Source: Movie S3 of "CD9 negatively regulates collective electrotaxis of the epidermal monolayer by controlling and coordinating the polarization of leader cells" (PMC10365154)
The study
The authors apply direct-current electric fields (EFs) to cultured sheets of HaCaT cells (human immortalized keratinocytes), film them by time-lapse microscopy, and test what the membrane tetraspanin CD9 and the growth factor HB-EGF do in the cells' response.

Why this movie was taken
It compares three treatments, side by side, all labelled 200 mV/mm. Left: EF + Vector (cells infected with control adenovirus Ad-GFP). Middle: EF + Ad-CD9 (adenovirus overexpressing CD9). Right: EF + Ad-CD9 + HB-EGF (CD9 overexpression plus added recombinant human HB-EGF; methods give 100 ng/ml). Images are greyscale transmitted light, with no fluorescent marker shown. The small symbol under each label marks the field axis, with + (anode) on the left and - (cathode) on the right. Red curves and yellow arrowheads are the authors' overlaid trajectories of selected cells. The methods state 6 h of EF stimulation; frame interval and movie duration are not stated, and no clock is evident in the frames supplied. 45 frames.

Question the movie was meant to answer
How do the cells move in the field under each treatment, and do the three panels differ in direction, distance or cell shape?

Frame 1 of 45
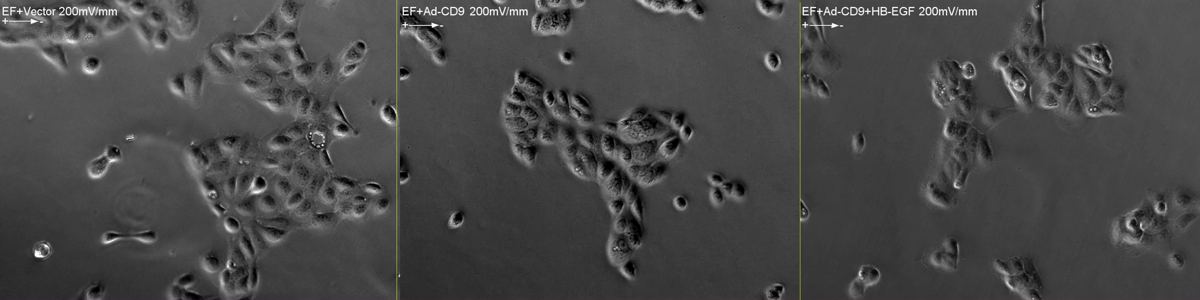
HaCaT keratinocytes grow as epithelial islands, held together by cell-cell junctions and anchored to the dish by integrins. In skin, a wound short-circuits the epidermal potential and creates an electric field pointing into the wound. Keratinocytes read such fields partly through EGF receptor signalling, but reports on HaCaT direction disagree: sheets moved to the anode, with lamellipodia on that side, in one study (PMC7753989), and cells moved to the anode in another (PMC11763975) and to the cathode in a third (PMC7163358). CD9 organises integrins and partner proteins in the membrane and binds the HB-EGF precursor, whose shed form activates the EGF receptor. The experiment therefore asks whether excess CD9 alters this directed crawling, and whether supplying soluble HB-EGF changes the outcome.

At the start, the cells in all three treatments sit in cohesive patches with a few isolated neighbours, and no trajectories have accumulated. The control island is the broadest, with flattened, cobblestone-like cells and a smooth, taut-looking free margin; the CD9-overexpressing cells form narrower, more compact clusters. That may reflect CD9 or simply seeding density, and crowding itself affects motility. No group shows a consistent front facing either electrode, so the cells are not yet visibly polarised. A few rounded, refractile cells are probably dividing or weakly attached.

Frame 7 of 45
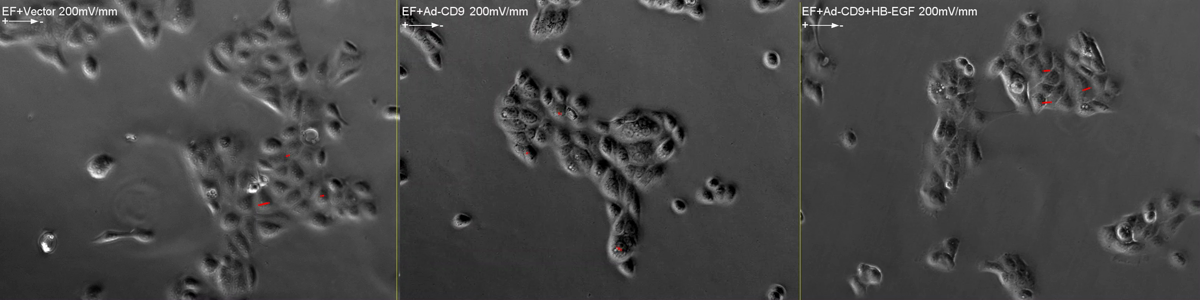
Cells divide in two of the three groups before clear migration begins. In the control island, a bright cell rounds up, detaching most of its spread edge as mitotic keratinocytes do, then pinches into two small rounded daughters that remain side by side. With HB-EGF, a rounded cell at an island's margin is already a pair by the next frame, and the two stay joined. Both support the earlier suggestion that some refractile cells were dividing. A control cell ringed with vesicles changes from an open ring to a compact rounded body, possibly a dying or extruded cell.

The HB-EGF islands and one smaller cluster shift first, about a third to half a cell length toward the anode, as a thin strand still spans two islands. The control sheet moves less, its cathode-side tip pulling back slightly, and the CD9 island least, its cathode-side lobe becoming more rounded. An early start with HB-EGF would fit receptors that already have ligand, but shifts this small could also be random motility or junctional contraction. The new track marks barely lengthen, so they do not yet establish directional differences.

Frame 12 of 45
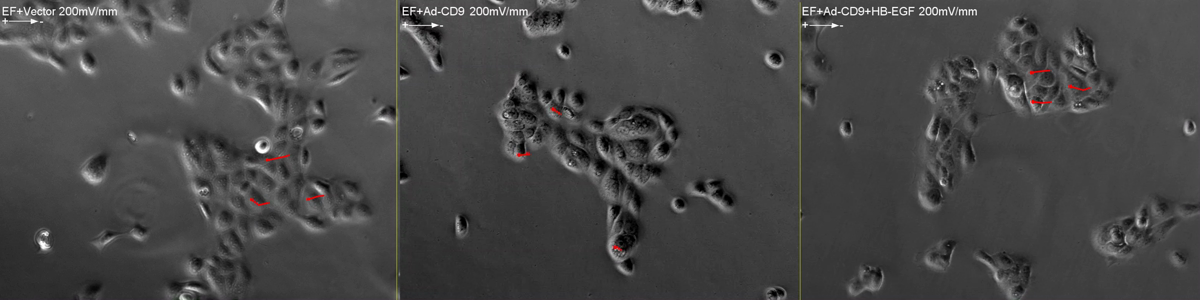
The control sheet begins to move as a whole toward the anode, faster than in the opening frames, while its cells continue to turn over. The bright probable daughter cells from the earlier division lose their refractile halo and flatten back among their neighbours, as expected when keratinocytes rebuild adhesions after mitosis. This strengthens the division reading. At the island's upper margin, another cell retracts from a spread shape through a teardrop to a bright sphere, probably entering mitosis, although detachment before death could look the same until it divides. The HB-EGF daughter pair flattens too.

The authors' tracks now lengthen anodally in the control and HB-EGF groups, by up to about one cell length. In the CD9 group two marked cells shift slightly the same way and the third barely moves. The anodal bias matches reports of HaCaT cells moving to the anode (PMC7753989, PMC11763975), although another reports the cathode (PMC7163358). No broad leading lamellipodia are evident, and the islands stay cohesive, so neighbour traction may contribute. CD9 alone shows no acceleration.

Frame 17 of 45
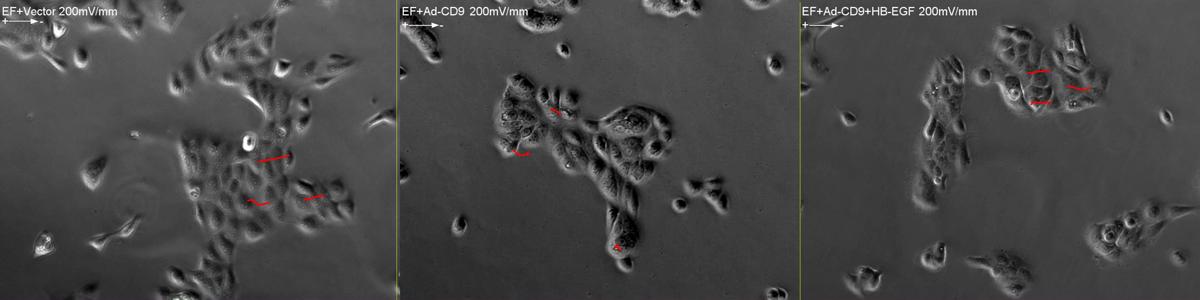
The control sheet is shifting toward the anode as a connected unit while its cells keep dividing. The sphere that rounded up earlier stays round, then lengthens across the field axis at the end of the interval. This looks like anaphase elongation and favours mitosis over detachment, although no cleavage furrow is clear yet. A second cell in the upper part of the island rounds up abruptly, probably entering mitosis.

The spherical cell has also moved anodally by about its own diameter, along with nearby cells. With so little spread edge for crawling, it is probably carried by its neighbours through junctions. Isolated cells nearby barely shift sideways, which argues against stage drift.

With HB-EGF, the strand joining the two islands is lost early, probably broken as they pull apart, and the cell at its end rounds into its own island. A lone HB-EGF cell that entered from the cathode side travels more than its own diameter toward the anode, faster than the marked control cells. The marked HB-EGF cells gain little. With CD9, the cell at the anodal lobe advances and the other two marked cells nearly stall, but the unmarked cathode-side lobe creeps anodally about as far as the HB-EGF islands do.

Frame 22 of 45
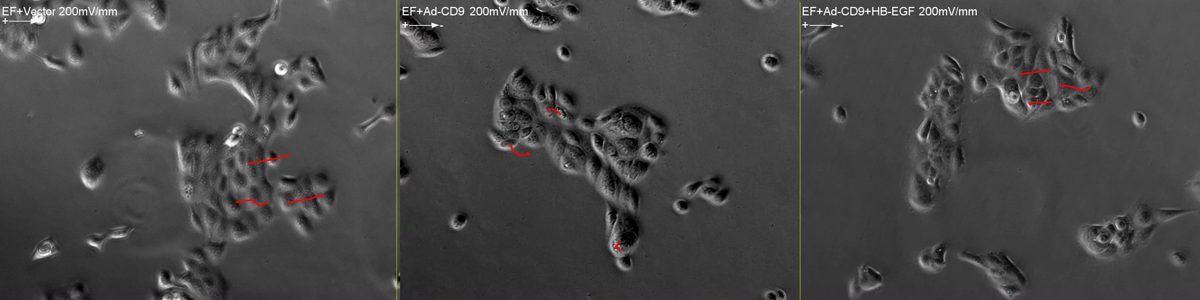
The control island draws in from its cathode side. The three marked cells move further toward the anode, and the cathode-side cells of the upper arm shorten from spread to compact shapes with a blunt edge. The main sheet's anode-facing margin advances less than its rear, so the island is compacting as well as migrating. Actomyosin contraction, transmitted through junctions as adhesions release at the rear, would explain this, though the movie cannot show the forces.

The elongated sphere separates abruptly into two bright bodies, supporting the division reading. They then become ragged and stay bright instead of flattening as the earlier daughters did, so a faulty division or cell death is possible. The second rounded cell stays spherical without a furrow.

With CD9, the anodal-lobe cell advances obliquely, another shifts slightly and the tail cell stays put, while the unmarked cathode-side lobe keeps drawing anodally. The marked HB-EGF cells gain only short anodal steps, but the lone HB-EGF cell again covers more than its diameter, about twice the distance of a marked control cell. Direct crawling is therefore fast there without neighbours, whereas a CD9-driven speed-up remains unsupported.

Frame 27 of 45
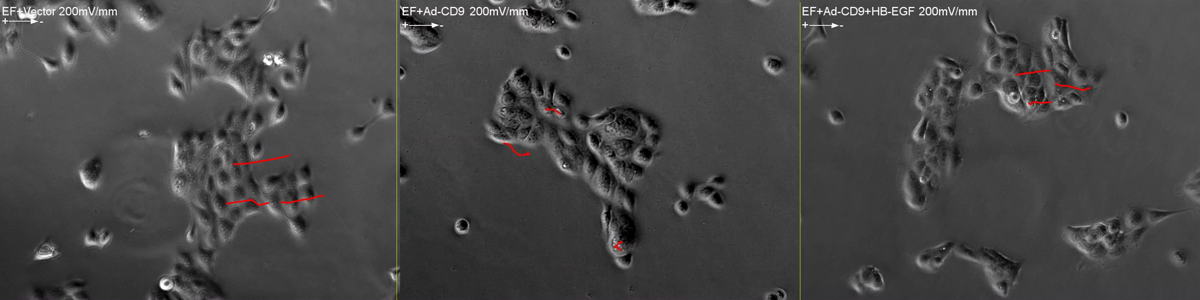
The control island keeps dividing as its cathode-side cells close up on the main sheet. The second sphere stays round for most of the interval, then pinches quickly along the field axis into two bright daughters, confirming mitosis. The earlier ragged pair loses its refractility and respreads among its neighbours, making the cell death or faulty division I raised less likely. Another cell rounds up in the lower part of the island, probably entering mitosis.

Marked control cells gain further anodal distance, but the sheet's anode-facing margin barely advances. The gap to the cathode-side lobe narrows, supporting compaction through contraction and junctional pulling.

With CD9, the anodal lobe creeps forward and the cathode-side lobe draws in behind it, while the tail cell stays in place. With HB-EGF, marked cells gain little, but an unmarked cluster advances anodally and keeps a thin cathodal tail, suggesting slow rear release. The lone HB-EGF cell moves more than one diameter the same way, still slightly farther than the marked control cells, so anodal movement there need not depend on neighbours. Marked cells in neither treatment outpace the control.

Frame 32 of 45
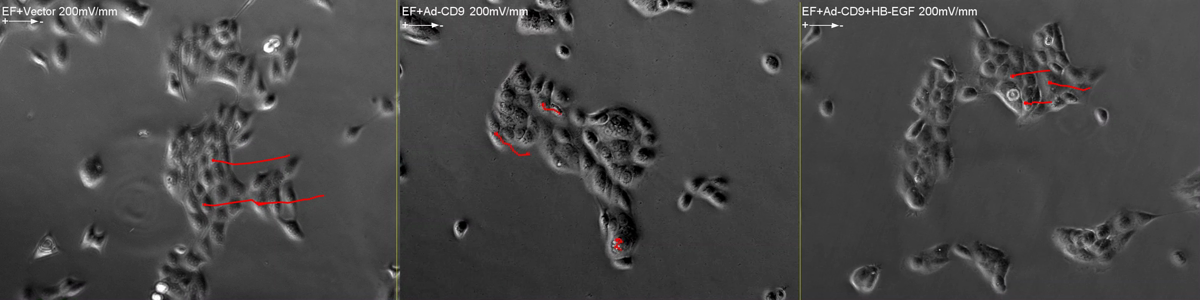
The control sheet keeps moving toward the anode and compacting. All three marked cells advance by more than half a cell length, while the anode-facing margin moves less. Cells along the cathode-side edge become elongated and line up with the margin, as expected of a contractile border under tension, though the force is inferred. The lower rounded cell resolves into two bright bodies, supporting the mitosis suggested earlier. The upper daughters stay rounded and pivot against each other without respreading, so their adhesions have not yet rebuilt.

With HB-EGF, the tailed cluster moves anodally and its rear cell draws up into a wedge, but a fine thread still runs back to the trailing cells. The body is outrunning a persistent rear link, either a retraction fibre or a bridge between cells. The isolated cell there moves more than its own diameter the same way, further evidence that neighbours are not required, whereas the marked cells within the island gain only short steps. Junctional cohesion may be holding them back.

With CD9, the anodal-lobe cell is the only marked cell that clearly advances, and the tail cell stays nearly fixed; the unmarked cathode-side lobe draws anodally a little more. Among marked cells, the control still moves farthest.

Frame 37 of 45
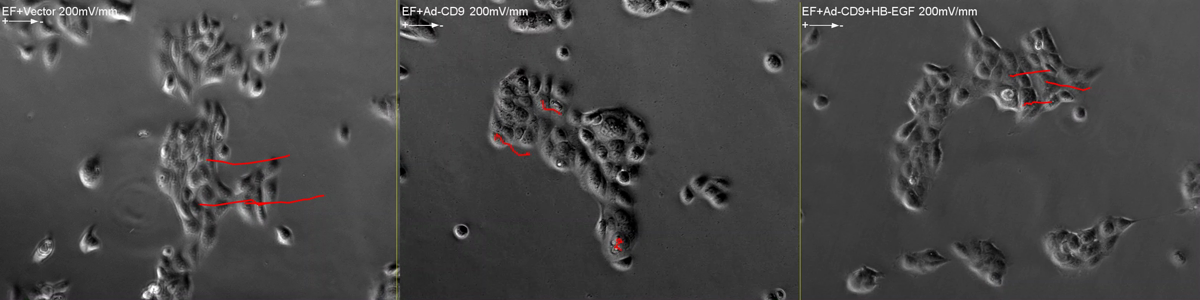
The control island keeps tightening from its cathode side, and its marked cells hold their earlier pace, gaining more than half a cell length toward the anode. The drawn tracks refresh only every few frames and understate this. The cathode-side lobe also moves anodally, shortening as its trailing cell changes from elongated to compact and is left apart. A cell on the main sheet's cathode-facing edge rounds in the same way. Both suggest rear retraction, though mitotic entry is possible. A fine strand linking the sheet to the island above disappears early, probably broken by opposing traction. The upper daughters stay bright for most of the interval, then quickly lose refractility, consistent with respreading and completed division.

With HB-EGF, the isolated cell again travels more than its diameter toward the anode. The tailed cluster moves on too, stretching its thread to the trailing cells longer and finer without breaking it, so that link is probably under growing tension. The marked cells gain only short steps, so tracks inside the island understate the motility of freer cells.

With CD9, the marked cells almost stall, although the cathode-side lobe draws anodally by about a quarter to a third of a cell length and a cell near its margin rounds up, possibly entering mitosis. A CD9-driven speed-up remains unsupported.

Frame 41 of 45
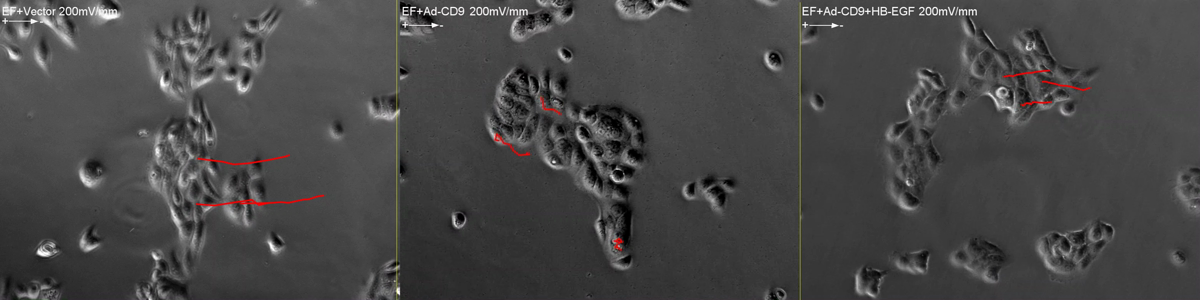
The control island still draws anodally at a steady pace, its marked cells gaining about half a cell length, and its cathode-side edge is reorganising. The teardrop cell on that edge slides against the sheet and lengthens along it without dividing, so rear retraction now explains its rounding better than the mitosis I had left open. The trailing lobe creeps closer, and cells at the island's upper and lower ends become spindle-shaped across the field. Pulling between islands could stretch them, although other work shows fields themselves can orient cells this way.

With HB-EGF, the long thread behind the tailed cluster snaps within a frame. A small bead on it recoils to the cluster's rear, and the wedge-shaped rear cell rounds at once, as expected when a link under tension gives way. A second cluster loses its pointed cathodal tail at about the same time. The freer cell beside the island moves anodally toward it, but the most anodal lone cell becomes angular without clearly advancing, so the response varies.

With CD9, marked cells stay nearly stalled and the tail lobe narrows, while the cathode-side lobe creeps anodally. A lone cell there drifts mainly across the field, showing little directional bias.

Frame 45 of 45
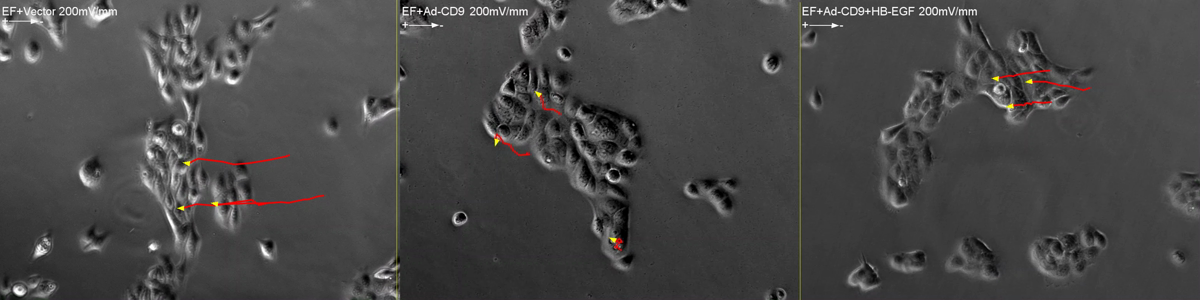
The control sheet releases a cathode-side attachment and keeps moving anodally. Its pointed rear edge stays stretched toward the trailing lobe, then recoils into a blunt margin, as expected when an adhesion under tension lets go. An upper cell rounds abruptly into a bright sphere, and so does a cell in the group on the anode side; both are probably entering mitosis, so division continues during migration.

The finished tracks run almost straight to the anode in the control, about five cell lengths, and mainly anodally with HB-EGF, two to three. All three control tracks exceed every HB-EGF track. CD9 tracks are shorter and more oblique, two cell lengths at most, with the tail cell almost stationary. The unmarked CD9 lobe on the cathode side has itself drawn in by about two cell lengths, so CD9 cells are slowed and not insensitive to the field. CD9 overexpression therefore looks inhibitory here, with partial recovery after HB-EGF. CD9 cells remain compact, while several HB-EGF cells are flatter and more angular. Stronger adhesion or reduced ligand shedding with excess CD9, bypassed by soluble HB-EGF activating the EGF receptor, could explain this. However, few cells were selected, and island size differs between treatments.

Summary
HaCaT keratinocytes migrate by gripping the dish through integrins while junctions carry traction between neighbours. In the control, the sheet hardly moves in the first frames, leans toward the anode by frame 12, then moves and compacts at a steady pace through frame 45. Its cathode-side edge travels over twice as far as its anode-facing margin, so a broad sheet becomes a narrow column across the field. Rear adhesions releasing under actomyosin contraction could produce this, though forces were not measured. Division continues meanwhile: rounded control cells split around frames 5, 18, 26 and 30, and several daughters respread; an HB-EGF cell divides by frame 2.

CD9-overexpressing cells remain a compact island. Its anodal lobe creeps forward and its unmarked cathode-side lobe draws in by about two cell lengths, while its tail cell stays nearly fixed to frame 45. With HB-EGF added, cells start moving anodally at once and take modest steps, while an unmarked cluster and some single cells travel farther; the cluster's stretched rear thread snaps between frames 38 and 39. The anodal direction agrees with some HaCaT studies (PMC7753989, PMC11763975) but not all (PMC7163358). Real time is unknown because no frame interval is given.

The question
The movie answers most of it. By frame 45, control cells have moved farthest, almost straight toward the anode. Marked CD9 cells have moved least, with shorter, oblique tracks. HB-EGF cells are intermediate and again mainly anodal, consistent with partial rescue. Following whole islands instead of selected cells gives the same order: the main HB-EGF islands shift about half as far as the control sheet and the CD9 island about a third. Control cells become elongated, many across the field; CD9 cells stay compact; several HB-EGF cells become flatter and more angular. This movie has no field-free panel, but in a companion recording from the same paper an unstimulated sheet shifts only about a tenth as far as its field-exposed partner. One island or a few per group, of unequal size, still prevent firm conclusions about speed. Without HB-EGF on vector cells, specific rescue cannot be separated from general stimulation, and receptor signalling is not visible. Another companion recording fits ligand shortage: selected cells in CD9 islands mixed with control cells run anodally, but not when anti-HB-EGF is added.

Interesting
First, island rears advance faster than fronts in the control and also with CD9 (frames 1 to 45), so compaction contributes to displacement, and the position of a marked cell affects its track length. I am sure of the shape change, and the companion field-exposed sheet does the same. Traction microscopy and myosin inhibition would test the mechanism.

Second, a lone HB-EGF cell is the fastest cell followed (frames 12 to 41): it covers about six cell lengths, faster than any marked control cell, while an unmarked HB-EGF cluster also outpaces the marked island cells. Lone CD9 cells show no anodal drift. HB-EGF may restore motility more fully where cohesion is weak. Confidence is moderate, because some lone HB-EGF and control cells barely move. Tracking every cell against neighbour number, with E-cadherin blockade and EGF receptor inhibition, would test it.

Third, control cells at the island's ends become spindle-shaped across the field (frames 41 to 45). The field may orient them, or traction between islands may stretch them. I am confident of the shape, but not the cause. Comparing isolated and bridged cells, cutting bridges by laser and rotating the field would separate these.

